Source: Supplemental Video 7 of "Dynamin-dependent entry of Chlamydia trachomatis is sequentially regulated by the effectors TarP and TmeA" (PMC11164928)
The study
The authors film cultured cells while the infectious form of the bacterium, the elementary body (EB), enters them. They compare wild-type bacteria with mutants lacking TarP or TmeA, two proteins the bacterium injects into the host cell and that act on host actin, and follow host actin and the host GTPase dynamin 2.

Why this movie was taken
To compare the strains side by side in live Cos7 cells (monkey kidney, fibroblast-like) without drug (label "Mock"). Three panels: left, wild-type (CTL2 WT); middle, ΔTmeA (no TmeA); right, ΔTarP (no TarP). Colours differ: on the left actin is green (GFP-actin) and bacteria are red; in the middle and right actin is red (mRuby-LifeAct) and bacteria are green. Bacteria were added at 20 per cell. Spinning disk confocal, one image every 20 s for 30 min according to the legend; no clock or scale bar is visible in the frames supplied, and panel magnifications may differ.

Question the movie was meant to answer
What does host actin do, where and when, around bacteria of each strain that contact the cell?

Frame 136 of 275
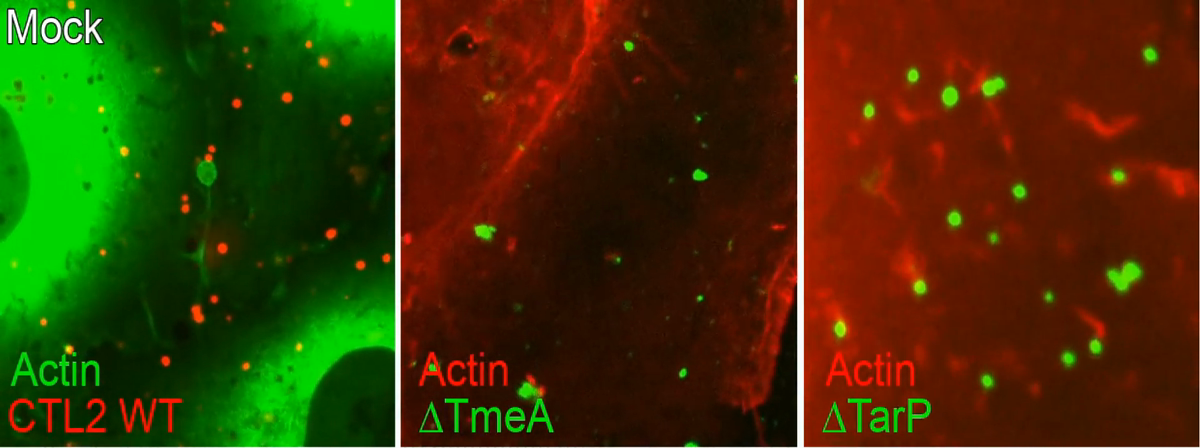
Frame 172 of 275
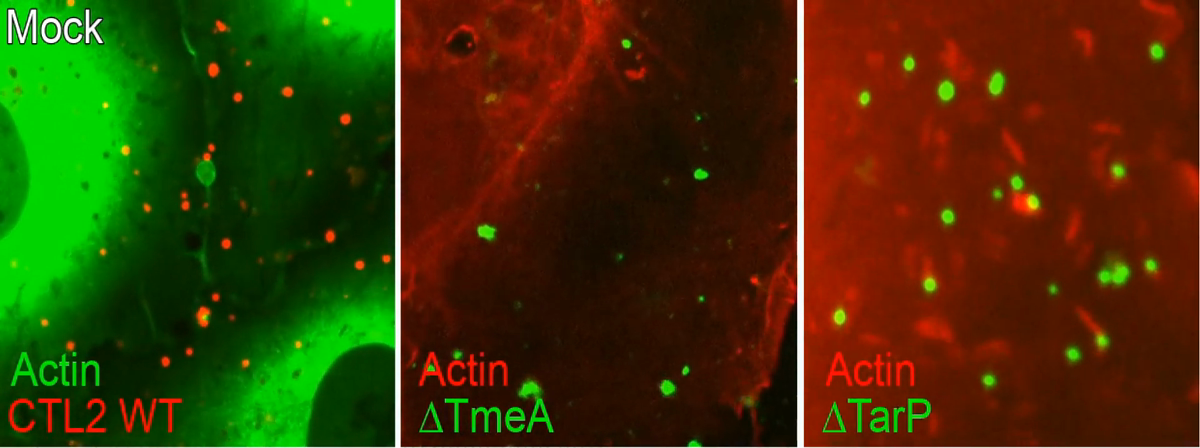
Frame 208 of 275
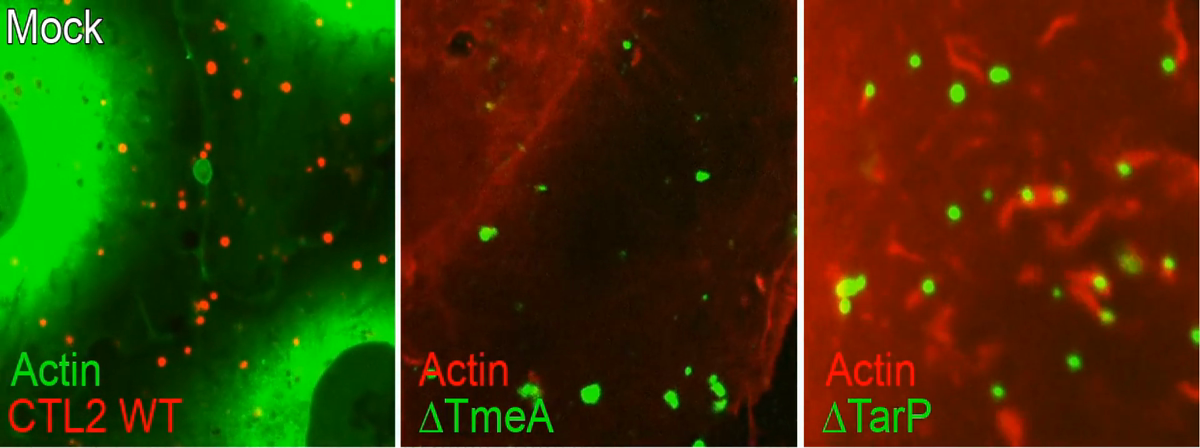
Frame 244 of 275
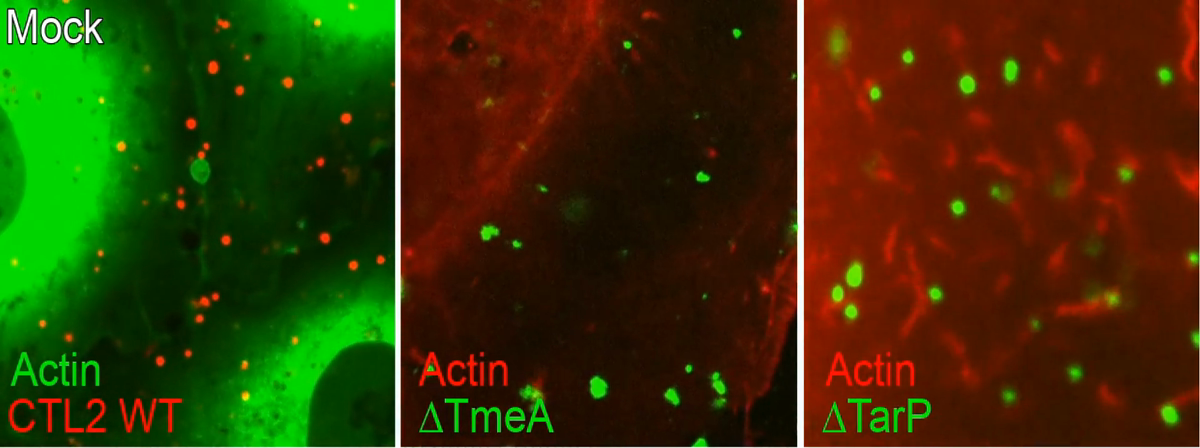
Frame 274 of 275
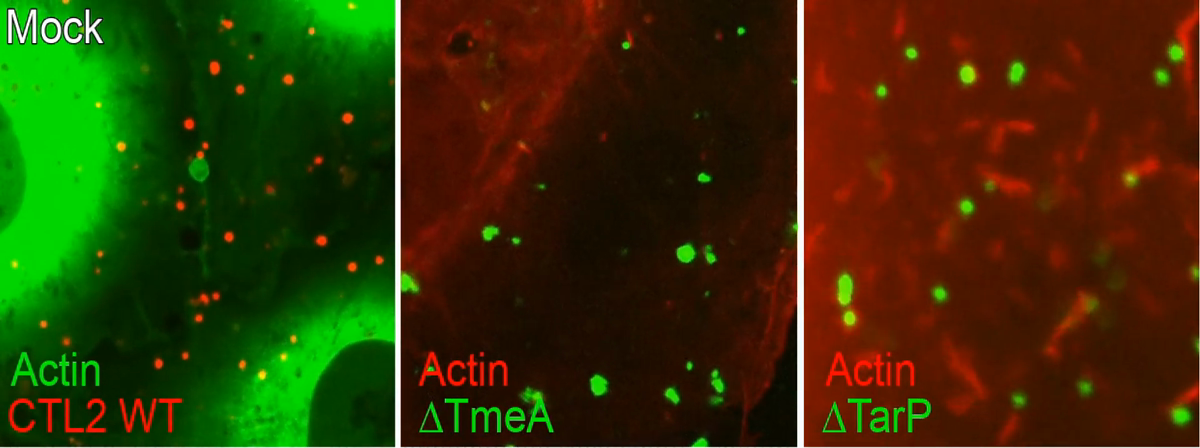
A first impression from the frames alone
One actin band spans two neighbouring ΔTarP EBs; both then dim, and one moves off. Seen: a one-sided patch at one EB (frames 172-180) extends as a curved band (188) and spans both EBs (203-208). Both EBs turn dim and blurred by 219-227, and one later changes position while sharp EBs stay put. Known: TarP bundles actin locally, and TmeA drives N-WASP-Arp2/3. Inference: without TarP the network may not stay confined to the bacterium that triggered it, so one EB could recruit actin to, or help the entry of, its neighbour. The later movement could be transport after entry. A host ruffle sweeping over both EBs is the main alternative.

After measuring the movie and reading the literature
Actin from one bacterium reaches its neighbour before fading
In one pair of Chlamydia lacking the actin-organising protein TarP, an actin patch that began at one bacterium spread to its neighbour, which gained its own actin coat about four minutes after the first, and both then faded from focus; whether they entered the cell, and whether one helped the other, is untested.

The decisive tests are missing. Entry needs inside-outside staining, and help between bacteria needs a mixed infection; neither can be done on this movie. The one timing test possible found no sign of help: neighbours did not dim significantly closer in time than shuffled ones (p=0.29, six events).

Bacteria lacking TarP still have TmeA, which switches on branched actin through host N-WASP (established knowledge). The first reader noticed an actin band spanning two of them before both faded. The band is real, and its order is clear. The movie has 92 real images, 20 s apart. Actin first ringed the lower bacterium, EB1, at frames 161-167. A patch then grew on one side while EB1 moved about 39 pixels away, still sharp. The patch touched the upper one, EB2, by frames 173-182, but EB2 had no coat until frame 200, about four minutes after EB1. EB1 lost half its light by frame 212 and EB2 by 221-224, in turn rather than together. Five other bacteria kept their brightness, so this is not bleaching or a general focus change. EB2 then wandered about four bacterial widths.

A second burst at frames 206-233 reached two more bacteria. In all, actin begun at one bacterium reached four neighbours in this panel, and only one of four showed the clean sequence of contact, new coat and fading. One had actin already, one gained actin but its fading was not cleanly measured, and one stayed uncoated. In the only other ΔTarP movie, a dynamin 2 band joined a bacterium to a clump before the bacterium faded. I saw no equivalent in sampled wild-type or ΔTmeA frames, which are not matched.

A ruffle spreading from EB1 and sweeping in EB2 is the best explanation, at about even odds. EB2 carries TmeA too and may have acted alone. A passing host ruffle is less likely, because actin began on EB1, although ruffles away from bacteria are common.

The paper already says diffuse ruffles engulf ΔTarP bacteria, and Figure S2e shows a ruffle beside a cluster; the main figures were not opened. A review says TarP spatially restricts actin, and Salmonella is known to share ruffles. What is left as new is the order of events in one Chlamydia pair: a new case of a known kind.

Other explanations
1. Independent triggering: EB2, with its own TmeA, made its own actin about 4 min later and the bands merged (about 30%). For: EB2's coat appears abruptly long after contact; timing test negative; one reached EB was never coated. Against: the new actin appears inside an already joined band.
2. Host ruffle sweeping over both (about 12%). For: 327 of 496 thresholded actin regions touch no EB; all 6 dimmers have a dimming nearest neighbour (p=0.0013), which fits a permissive cell region as well as a neighbour effect. Against: the ring starts on EB1 and grows outwards with no band seen approaching.
3. Focus or local surface movement, with no entry (about 8%). For: single plane, no z data. Against: five reference EBs and the nearby small EB stay sharp while the pair blurs, and the two dim in turn. Bleaching is excluded by the same references.
4. Colour bleed: rejected. Uncoated EBs look dark in red (core -20 to -29), so yellow is real actin signal.

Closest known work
Nearest that I opened: PMC12203932 (2025 review), which states that TarP spatially restricts actin and that without it TmeA-associated actin resembles mini-ruffles and blooms. This covers the spreading; its primary source (ref. 37) was not identified or opened.
PMC11164928 (source, opened): diffuse ruffles engulf ΔTarP EBs; spread to a neighbour is not treated in the passages read.
PMC3406100 (Salmonella, opened): several bacteria enter through one ruffle, and a non-ruffling reporter docks at a helper's ruffles. Same idea of shared entry; differs in organism, in motile bacteria docking on existing ruffles, and in being tested by co-infection.
PMC5955597 (Chlamydia macropinocytosis-like entry, opened by keyword only): the one passage returned concerned filopodia.
PMC6529635 (opening of abstract only): Salmonella ruffles fuel bystander entry.
Searches for Chlamydia cooperative or in-trans entry gave no direct match in titles and openings.
Left as new: the time order in one Chlamydia pair - coat on the first, spread, coat on the second, fading in turn.

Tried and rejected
Went against the reading: timing of neighbour dimming, no signal (p=0.29, 6 events, low power, no positive control). EB2 in contact with the patch for about 3 min uncoated. Track 29 reached, uncoated and sharp through the burst; it falls below 60% of its brightness only near frame 260. Track 24 had actin before the second burst and falls below 60% only near frame 260. The two EBs dim in turn, not together as first described.
Uninformative: clustering of dimmers (6 of 6, p=0.0013) cannot be separated from a permissive cell region. The count of actin regions touching 2 or more EBs (34 of 496) includes static clumps and moving bars. No matched rate was measured in wild type.
Method faults: Gaussian-fit tracking swapped the identities of the pair and was not used for it; it was replaced by hand waypoints with local refinement. The track 29 values come from a check, where that fit stayed on the EB from frame 190. Three dimming times were set by hand.

